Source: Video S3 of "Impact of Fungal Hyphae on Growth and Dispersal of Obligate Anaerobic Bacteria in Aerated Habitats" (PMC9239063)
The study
The authors grow the aerobic filamentous fungus Coprinopsis cinerea (strain AmutBmut) in air together with the obligate anaerobic, rod-shaped, spore-forming soil bacterium Clostridium acetobutylicum (DSM 792). They map oxygen around the fungus and test whether it affects the bacterium's germination, growth and movement.

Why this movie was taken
It belongs to the dispersal experiment. Two agarose pads lie 5 mm apart on a microscopy slide at 30°C in ambient air. Pad A was inoculated with fungus and vegetative bacterial cells, pad B with fungus only. The gap was checked daily by microscopy; the matching still in the paper is from day 5 and shows air-exposed hyphae between the pads. Single greyscale view with no fluorescent marker or colour code; the exact microscopy mode is not stated. The paper describes a liquid film around air-exposed hyphae. Scale bar 10 µm. There are 57 frames; the frame interval is not given and no clock is printed.

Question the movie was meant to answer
Are bacterial cells present at the air-exposed hyphae between the pads, and if so, do they move, and where?

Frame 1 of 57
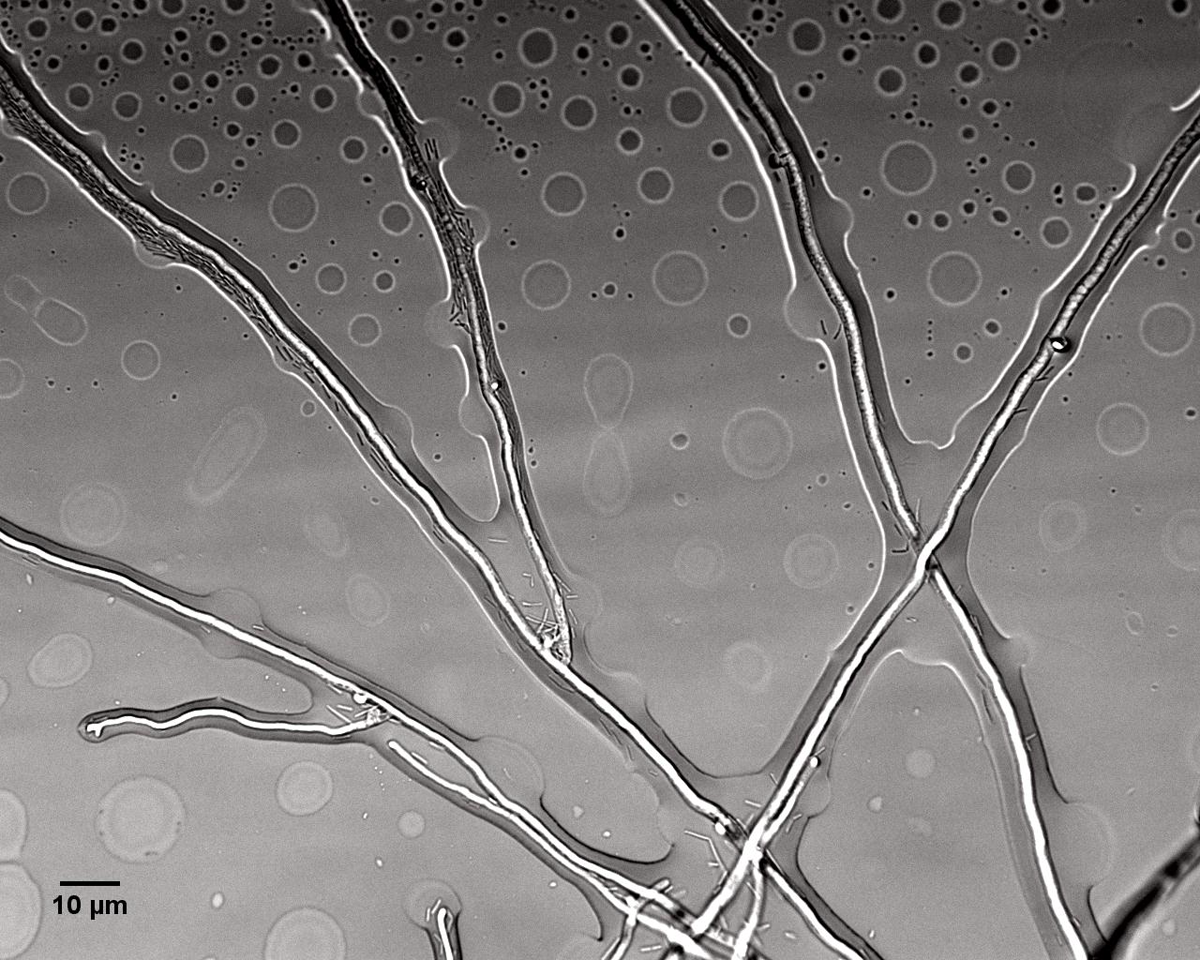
Hyphae of Coprinopsis cinerea have grown through the air gap between the two pads, branching and crossing, and each carries a sleeve of liquid. These sleeves merge where hyphae meet, giving a continuous wet network across an otherwise air-filled space. Rod-shaped cells about 3 µm long, consistent with the Clostridium acetobutylicum placed on pad A, sit inside this film. C. acetobutylicum can swim with flagella but needs water to do so, and as an obligate anaerobe it cannot grow in oxygen. The fungus could therefore help twice: the film offers a path, and hyphal respiration probably lowers oxygen close to the hypha, though this image does not report oxygen.

The bacteria have already reached the air-exposed hyphae. They are crowded along two hyphae, mostly lying parallel to them, as expected for rods confined in a narrow film. Along the same hyphae they thin out toward the junction where the two meet, then gather there in a less ordered cluster where the film widens. Other hyphae carry only scattered rods, and the droplets on the surface between hyphae look largely empty, so occupancy follows the connected film. The following frames test whether these cells swim, drift or stay put; one image cannot show that, or whether they are dividing.

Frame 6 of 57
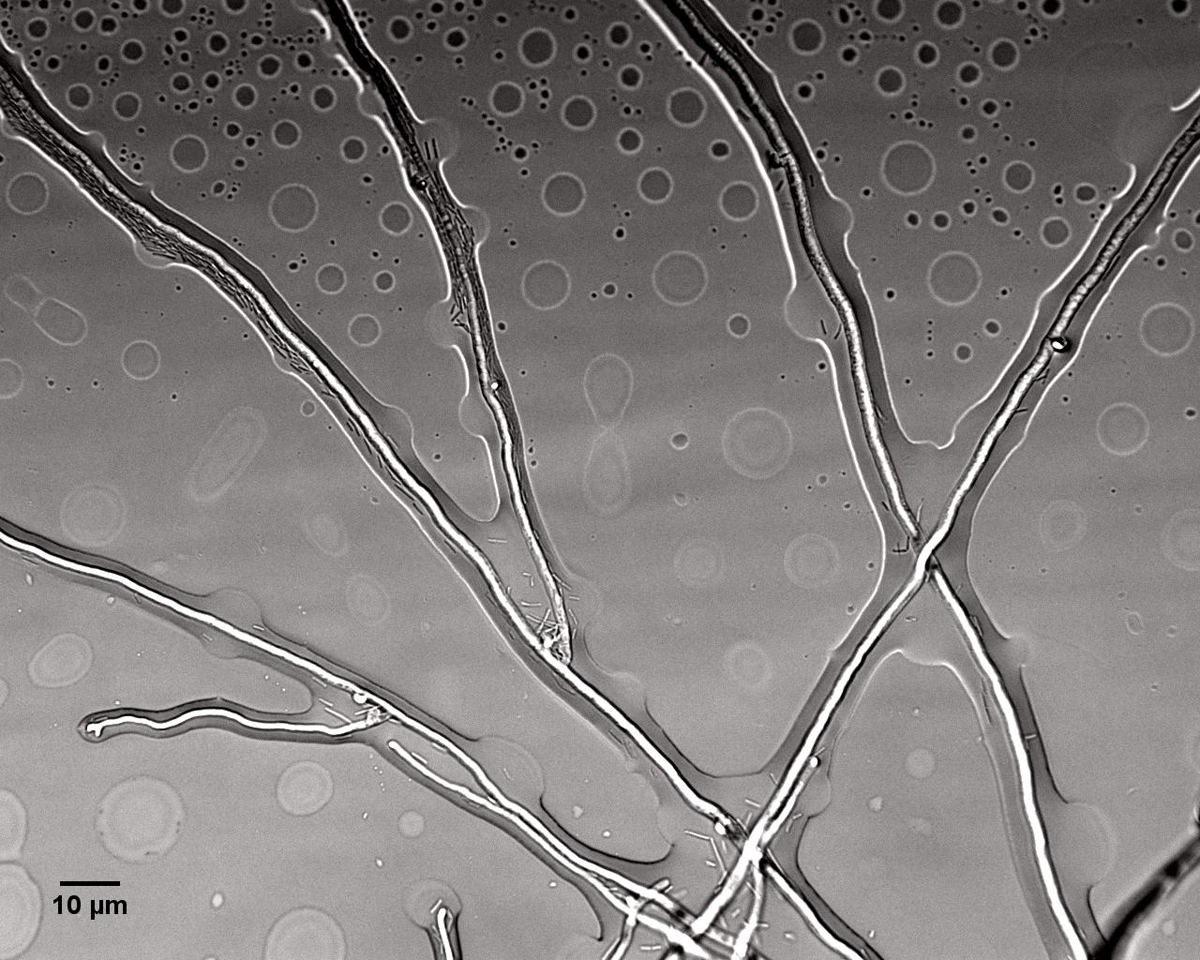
Bacteria are already travelling along the hyphae through the liquid film, and in both directions. In the loose file along the flank of the crowded hypha, between its packed stretch and the junction, one rod advances about 6 µm toward the junction, while another comes about 5 µm the opposite way and the two close on each other. On the sparsely occupied hypha a rod moves about 3 µm away from the branch point, and on one arm leading to the hyphal crossing another slides about 3 µm toward the crossing. They move lengthwise, as swimming rods guided by a narrow channel would.

The film edges hold, and neighbouring rods stay where they are, including most in the wide film at the junction. A single current cannot move cells both ways in one sleeve, so self-propulsion is the likelier cause. The packed rods jostle but keep their alignment. The free hyphal tip has not extended, so fungal growth is not carrying the cells.

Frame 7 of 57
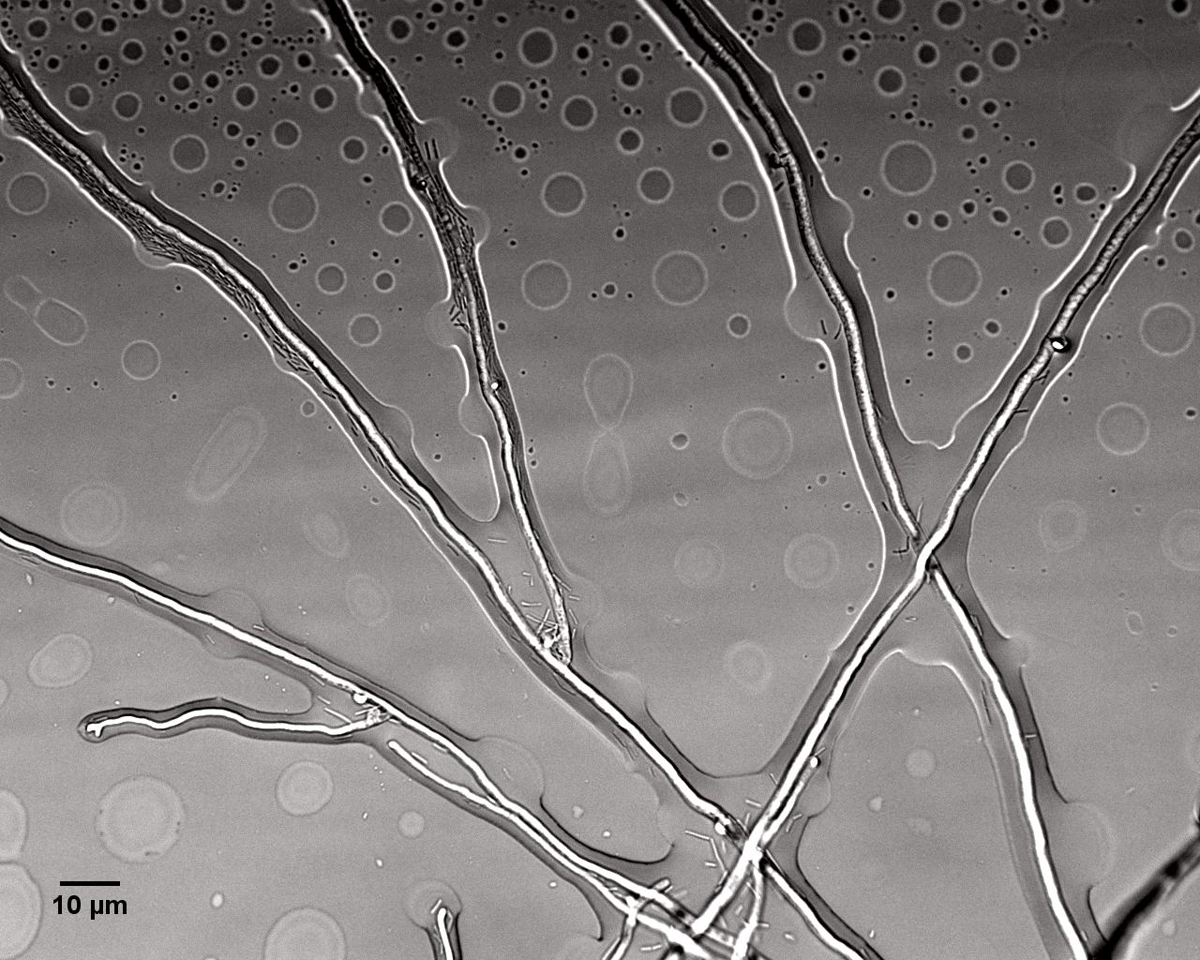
Bacteria keep moving in the narrow film along the flank of the crowded hypha, and one step is short enough to follow individuals. The rod heading for the junction and the rod coming the other way each shift by up to about 1 µm, a fraction of a cell length, so they draw closer together while lying roughly along the hypha. Other rods in the file also change spacing and tilt.

The isolated rods in the wider film at the junction stay essentially where they were, and the film edges do not move. A bulk flow through the whole network is therefore unlikely, and cells approaching each other in one sleeve are better explained by swimming than by drift. The stationary cells probably adhere to a surface, are pinned by a shallow film, or lack active flagella.

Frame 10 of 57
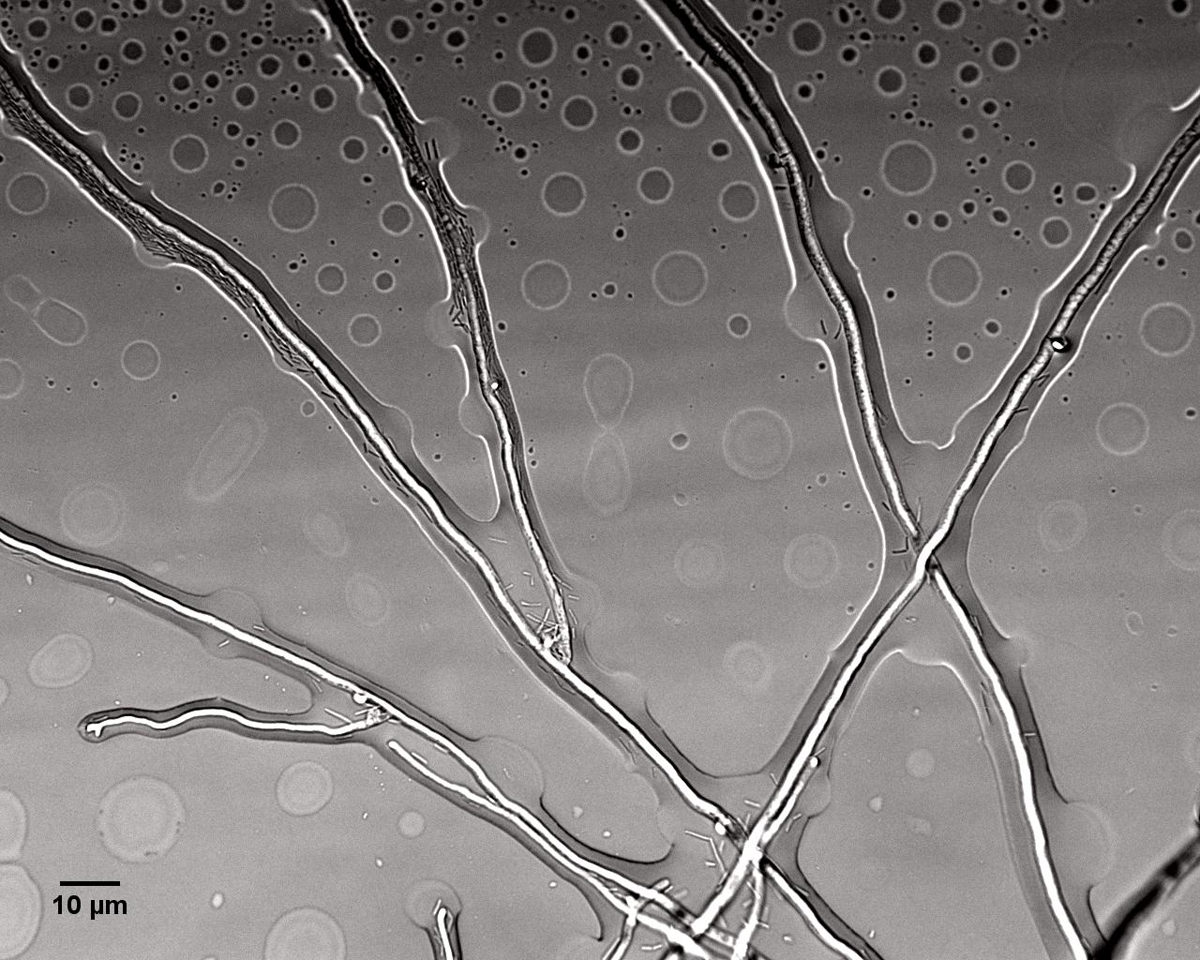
Two bacteria travelling in opposite directions pass each other in the film along the flank of the crowded hypha. The rod bound for the junction gains nearly 5 µm and the oncoming one about 3 µm, and both keep going. The sleeve therefore has room for two cells abreast, and opposite travel at one place argues against a shared current and for self-propelled cells.

Elsewhere, a lone rod in the widened film beside the sparsely occupied hypha, upstream of the branch point, turns as it moves. It swings from one tilt through nearly level to the opposite tilt while its centre advances about 2 µm, so it cannot be stuck down along its length. A second rod near the meniscus at the branch also turns. Rotational Brownian motion, tethering at one pole or weak flagellar activity could each cause the turning; without a frame interval the rate cannot separate them. Rods in the wide film at the junction stay still.

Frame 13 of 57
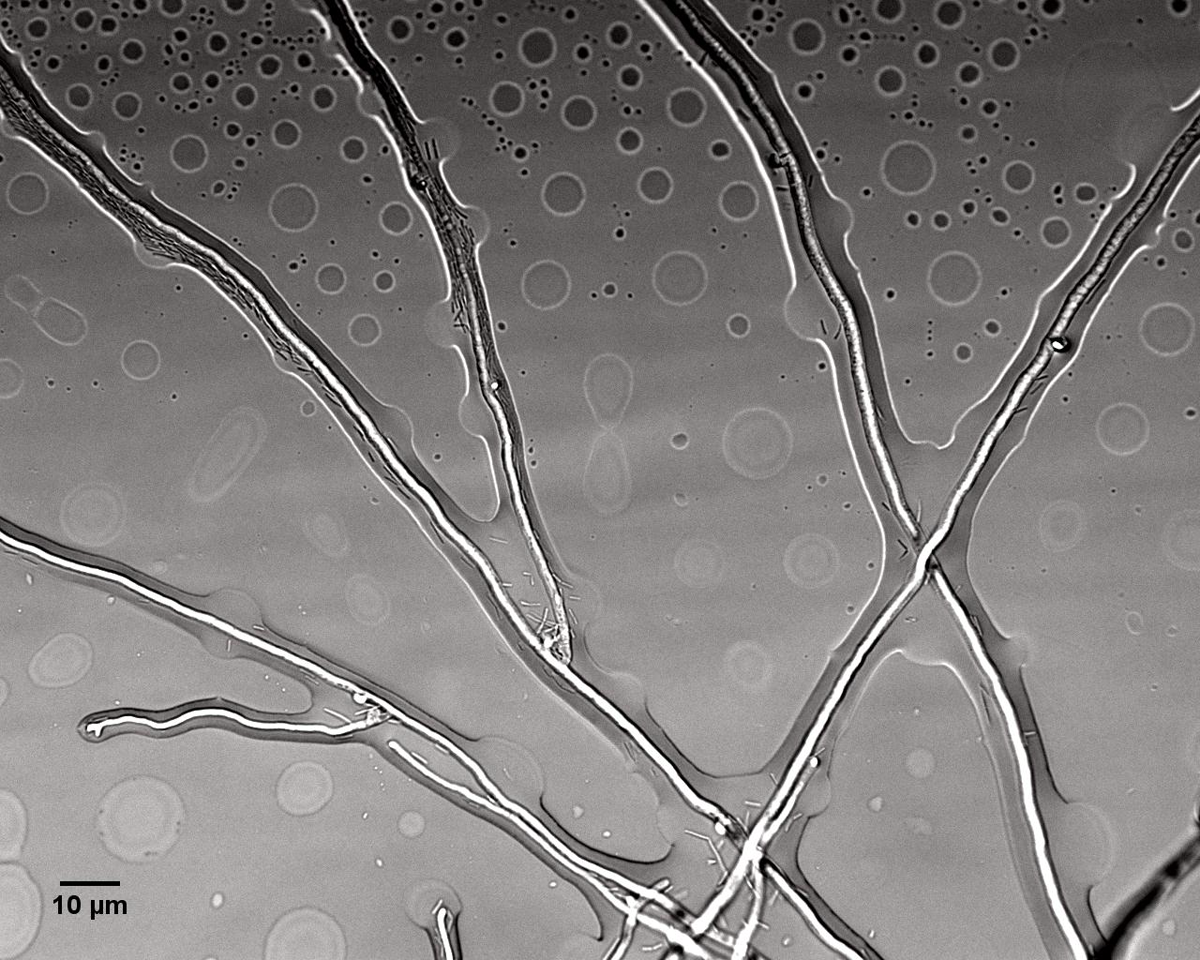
Two bacteria beside the hyphal crossing turn together as a hinged pair, so they are free to pivot but do not travel. The rods meet at one end and roughly keep the angle between them as the pair swings the same way over successive frames, from an L to a sideways V pointing at the hypha. Their meeting point moves less than a cell length. Such coordinated turning suggests that they are joined at their poles, perhaps as daughters that have not separated after division. That would not show division here in air, since they could have arrived already linked, and chance contact remains possible.

A third rod, which had lain across the pair, now moves away from it past the hypha, so pivoting and travelling cells share this pool. Along the crowded hypha, the rod heading for the junction gains another 4 µm, while the rods scattered in the wide film at the junction keep their places. The difference probably lies in attachment or flagellar activity.

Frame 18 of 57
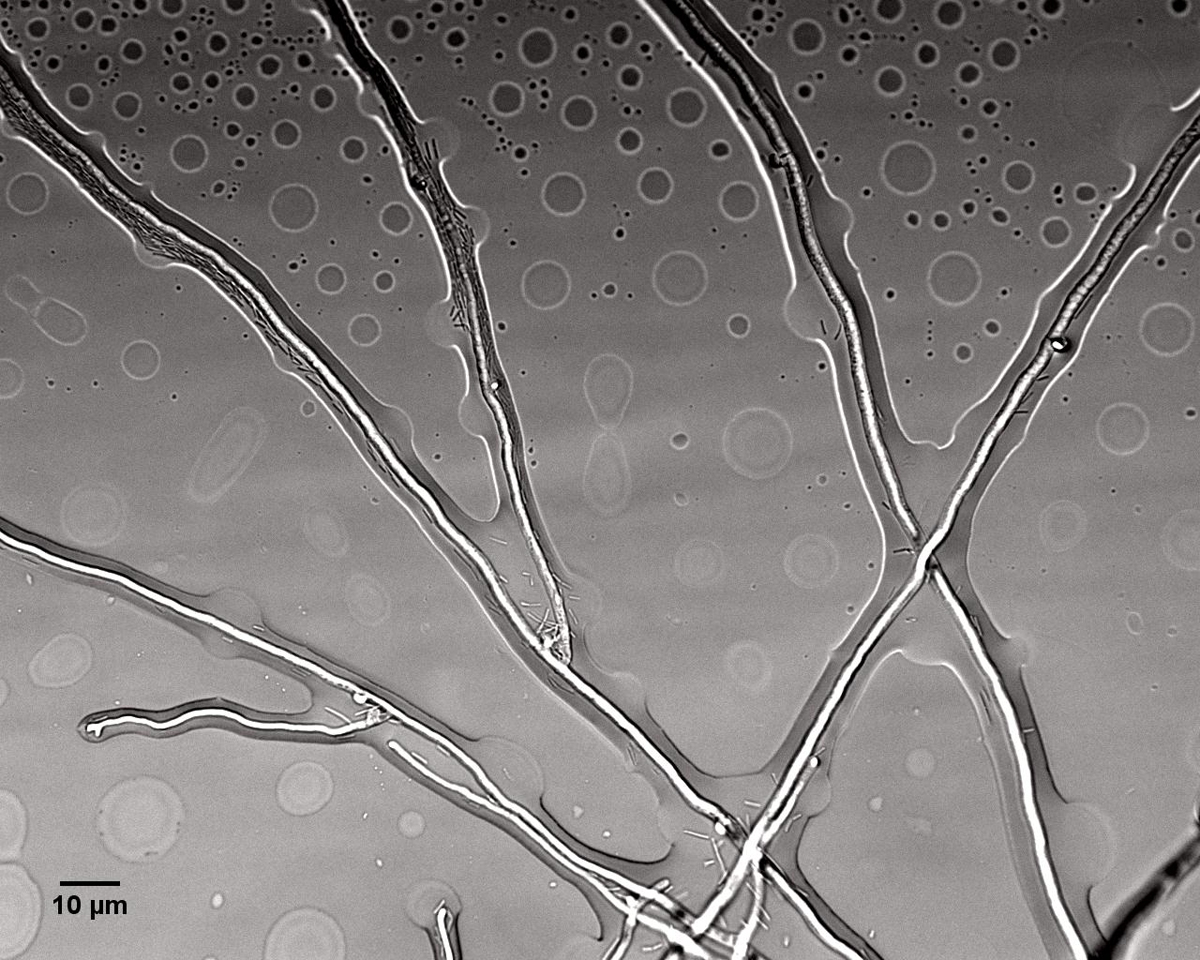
Bacteria keep running along the hyphae while others turn in place. In the film along the flank of the crowded hypha, the rod heading for the junction gains another 6 to 7 µm and a second rod follows it by about 5 µm. Both move lengthwise with scarcely a backward step, which thermal jostling would not sustain, so they are probably swimming. A rod on the sparsely occupied hypha also advances about 2 µm toward the branch point.

The lone rod in the widened film of that hypha swings from upright back toward level, so its turning has reversed. Such back-and-forth turning fits rotational Brownian motion, or a weakly active or pole-tethered cell, better than a persistent eddy.

At the hyphal crossing, the sideways V gives way to a nearly level rod with its partner foreshortened against the hypha. The partner has probably tipped out of the focal plane as the pair went on turning, so the two may still be joined. The film edges hold.

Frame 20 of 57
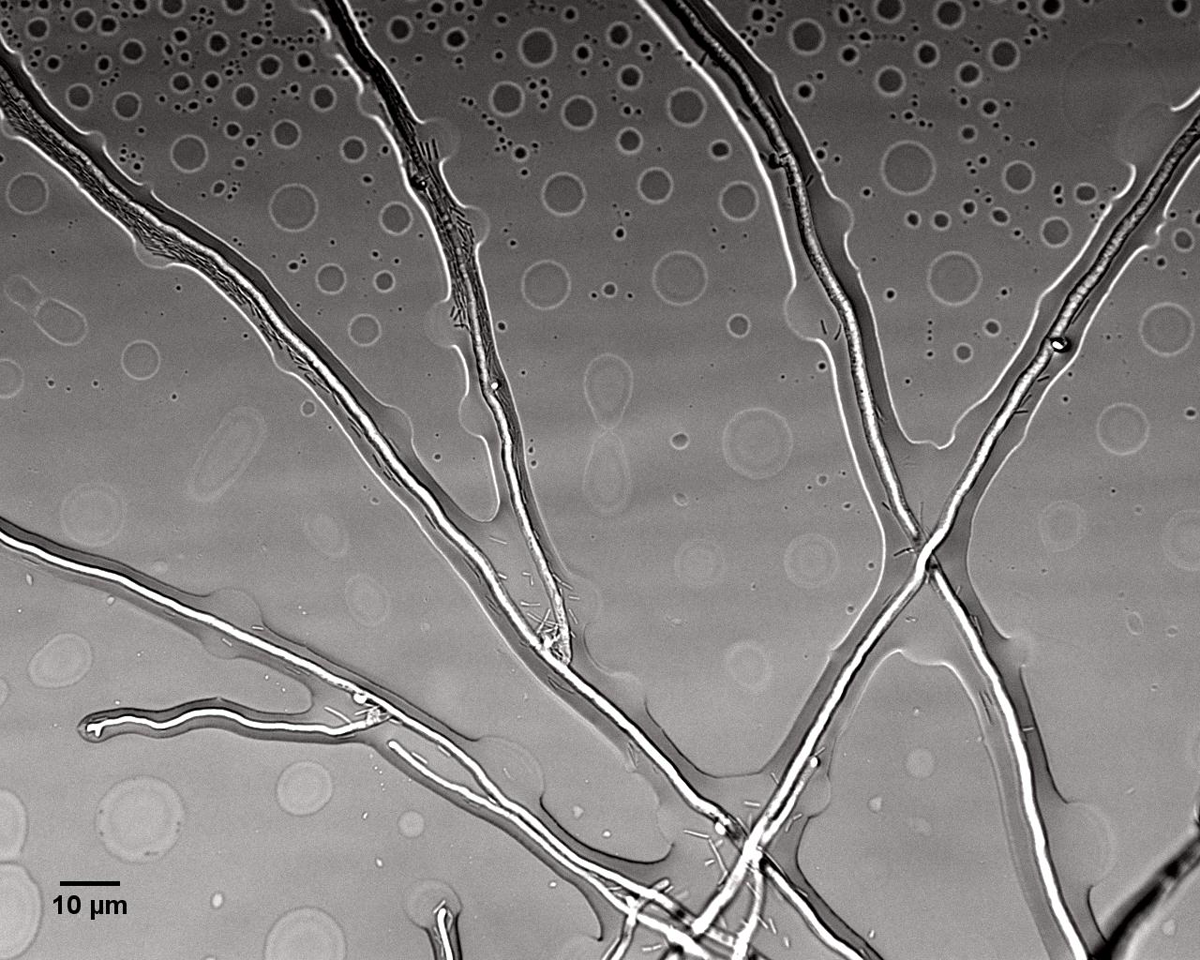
Some bacteria keep travelling over this short interval while others lie still in the same liquid. In the film along the flank of the crowded hypha, the leading rod moves about 2 µm closer to the junction and the follower about 1 µm. A rod on the sparsely occupied hypha gains nearly 2 µm toward the branch point, and one on an arm of the hyphal crossing about 1 µm toward the crossing.

Several isolated rods in the wide film above the lower junction hold both position and tilt, although they have open liquid around them. Crowding therefore cannot explain their stillness; they are probably stuck to a surface or pinned by a film about as thin as the cell, with little flagellar activity. Oxygen stress could also be limiting motility in some cells, but nothing here measures it. The film edges hold, so liquid is not carrying the moving cells along.

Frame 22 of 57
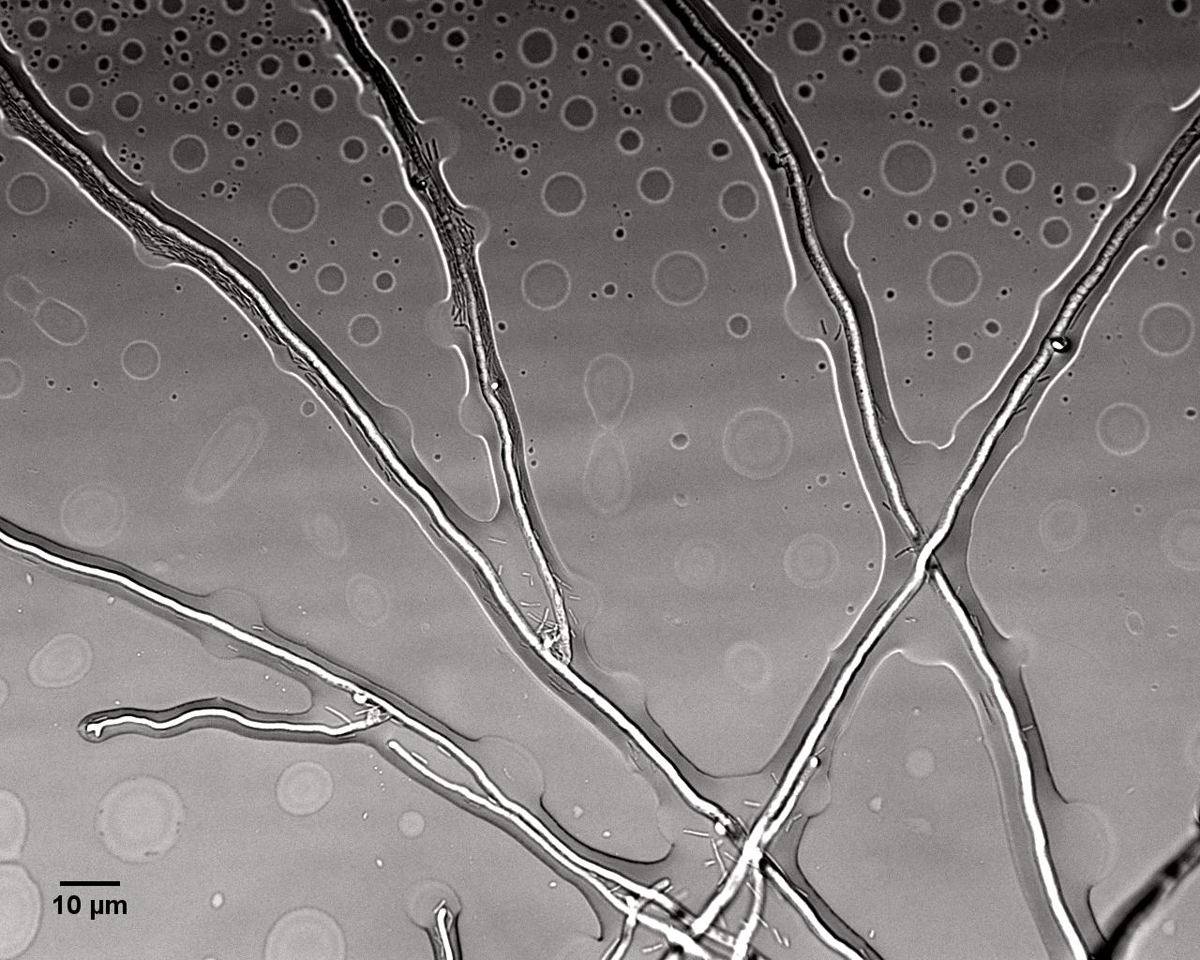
Bacteria continue to run along the film, and a cell that had been turning in place now starts to travel. The lone rod in the widened film beside the sparsely occupied hypha moves out of that bulge toward the branch point by about 1 µm; its earlier pivoting was therefore a pause or reorientation rather than permanent tethering. In the film along the flank of the crowded hypha, the leading rod gains another 2 µm and nears a small group of slower rods short of the junction.

In the wide film above the lower junction, one rod close to the hypha tips from a shallow slant toward upright, while its neighbours in the same liquid hold position and tilt. Attachment or motility seems to vary from cell to cell: some are free to pivot or swim and others are pinned. A shared current would be expected to disturb both. The film edges and hyphal tip do not visibly change.

